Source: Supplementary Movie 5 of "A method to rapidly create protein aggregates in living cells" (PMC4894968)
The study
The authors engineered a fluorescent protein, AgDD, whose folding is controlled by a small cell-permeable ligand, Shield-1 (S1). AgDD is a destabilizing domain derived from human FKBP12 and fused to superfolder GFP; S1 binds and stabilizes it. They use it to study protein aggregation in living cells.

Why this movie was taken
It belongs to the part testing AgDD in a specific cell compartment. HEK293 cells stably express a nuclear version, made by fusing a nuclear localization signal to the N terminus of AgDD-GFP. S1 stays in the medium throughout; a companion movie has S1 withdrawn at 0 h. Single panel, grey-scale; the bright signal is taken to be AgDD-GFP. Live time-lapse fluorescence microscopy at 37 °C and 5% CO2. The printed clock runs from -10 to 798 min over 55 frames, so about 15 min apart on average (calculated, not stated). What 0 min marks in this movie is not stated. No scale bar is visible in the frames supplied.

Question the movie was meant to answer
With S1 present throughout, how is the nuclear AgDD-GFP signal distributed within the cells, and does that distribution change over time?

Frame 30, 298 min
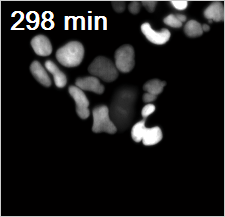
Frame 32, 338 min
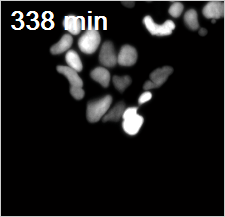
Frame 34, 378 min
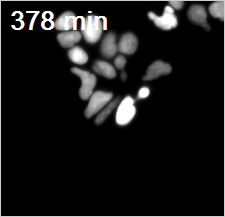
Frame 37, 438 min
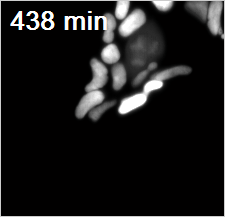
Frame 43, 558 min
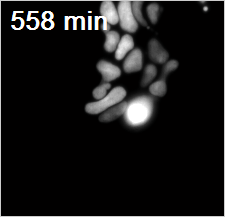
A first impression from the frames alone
Two touching nuclei enter mitosis together and rebuild as three nuclei. Seen: two adjacent nuclei (378 min) give way to one large faint oval containing a branched central patch (418 min), then three separate patches (438 min), then three small reporter-filled nuclei (458 min onward). Earlier notes estimated that the oval held most of the pair's combined signal. Known: a cell with extra centrosomes can build a multipolar spindle. Inference: a binucleate cell underwent tripolar division. Neither the background nor the question anticipates this. Two overlapping mitotic cells would normally give four nuclei, so one hidden nucleus is the main alternative.

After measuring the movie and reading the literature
Two neighbouring nuclei divide together into three
In one event, two nuclei that had stayed side by side for over six hours broke down together into one large pale cell shape with a branched chromosome mass and came back as three nuclei, most likely a cell with two nuclei dividing three ways, an error of a kind already known in this cell line.

What cannot be tested comes first: this movie has no membrane, spindle, DNA or depth information, so whether the two nuclei shared one cell is inferred. The one available test of shared cytoplasm went against it. The left nucleus was dimmer than the right in 17 of 17 sampled frames, with a median ratio of 0.71, reaching 0.98 only in the last frame before breakdown. Three frames of sister nuclei from filmed divisions gave 0.78-0.95. Thickness can alter widefield brightness, so this lowers confidence without excluding one cell.

The event itself is real, and it is one event. Two nuclei sit 19-27 pixels apart by hand-picked centres for 390 minutes. Between 378 and 398 minutes both vanish and a single large pale oval appears, as expected when nuclear envelopes break down and the reporter floods the cell. Inside is one branched brighter mass, which shows three lobes at 438 minutes and three nuclei at 458 minutes. The other 2 of 2 resolved divisions in this movie gave two nuclei.

Compared with a one-nucleus control, the oval has about twice the signal and 1.4-1.5 times the visible area, and keeps 74-89% of the pair's reporter against 73-81%. Both nuclei therefore contributed. This does not separate one doubled cell from two overlapping cells. A single central mass, the shared timing and the absence of a fourth nucleus favour one cell. The unequal daughters favour a hidden pair: the upper had about 1.8 times the signal of the right one at 578 minutes, but 1.1 times at 738 minutes, when the right one lay beside saturated cells. The upper daughter is one crescent and later one round nucleus; identities that late are followed by eye.

I put a binucleate three-way division at about 65%, two overlapping cells at 20%, recent fusion at 10% and a misassigned nucleus at 5%. Extra centrosomes, ploidy and cause are untested.

The paper does not report it. Text, Fig. 3b and Supplementary Fig. 3 do not show or discuss such a division. None was seen in five other movies, but only two have a nuclear reporter and both are washout conditions.

The nearest opened paper, PMC2289843, filmed spontaneous multipolar mitosis in HEK293 (about 1% of mitoses), including a three-nucleus outcome. Binucleate HEK293 cells (PMC5438690) and tripolar division of induced binucleate cells of other lines (PMC3208627) are also known. What remains new is at most one example joining these steps.

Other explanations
1. Two neighbouring cells dividing at the same time and overlapping, one of four daughters hidden: about 20%. For: the left/right brightness difference in 17 of 17 frames; total signal equal to two cells; upper daughter about 1.8 times the right one until 578 min. Against: a single central chromosome mass, no seam (weak test, no positive control, and near-equal brightness at 378 min would hide one), both breaking down in one 20-min interval, no fourth nucleus by 738 min.
2. Two cells fused shortly before mitosis, then a three-way division: about 10%. For: persistent brightness difference that becomes 0.98 in the last frame before breakdown. Against: only one frame is near equal; shape and focus also change.
3. Only one nucleus divided and the third body is a displaced or earlier nucleus: about 5%. Against: the oval holds both nuclei's signal, and the earlier small daughter is seen separately beside it.
Cause (AgDD or S1) is a separate, untested question: no parental control was filmed, and HEK293 does this spontaneously.

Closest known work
Nearest: PMC2289843 (opened in passages). Spontaneous multipolar mitosis in HEK293, about 1% of mitoses, filmed with H2B-GFP, including a tetrapolar metaphase ending as a tripolar ana-telophase with three nuclei, with unequal chromosome shares. Same: cell line and three-nucleus outcome. Differs: a chromatin label, and no binucleate mother in the passages read.
PMC3208627 (opened in passages): drug-induced binucleate cells of other lines filmed through bipolar and tripolar mitosis. Same: binucleate-to-tripolar route. Differs: induced, other cells.
PMC5438690 (opened in passages): binucleate HEK293 cells, commoner in spheroids than flat culture, from failed cytokinesis. Differs: their next mitosis is not followed in the passages read.
PMC5355243 (title and opening only): asbestos-induced binucleate cells with multipolar divisions.
Left as new: at most one example joining the two known steps in untreated flat HEK293 culture.

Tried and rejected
Seam search across the oval: none found, but weak and without a positive control. Automatic neighbour tracking: only 6 of 16 tracks survived; the pair's spacing there was 14-25 px, and few other pairs are available for comparison. Equal-brightness test for a shared cytoplasm: came out against it, 17 of 17 frames below 1. Top lobe of the upper daughter at 518 min as a fourth nucleus: no dip along it, one crescent at 578 min, one round nucleus at 738 min. Splice or display artefact: not seen. Search for a Shield-1 or destabilizing-domain link to binucleate cells: nothing relevant.

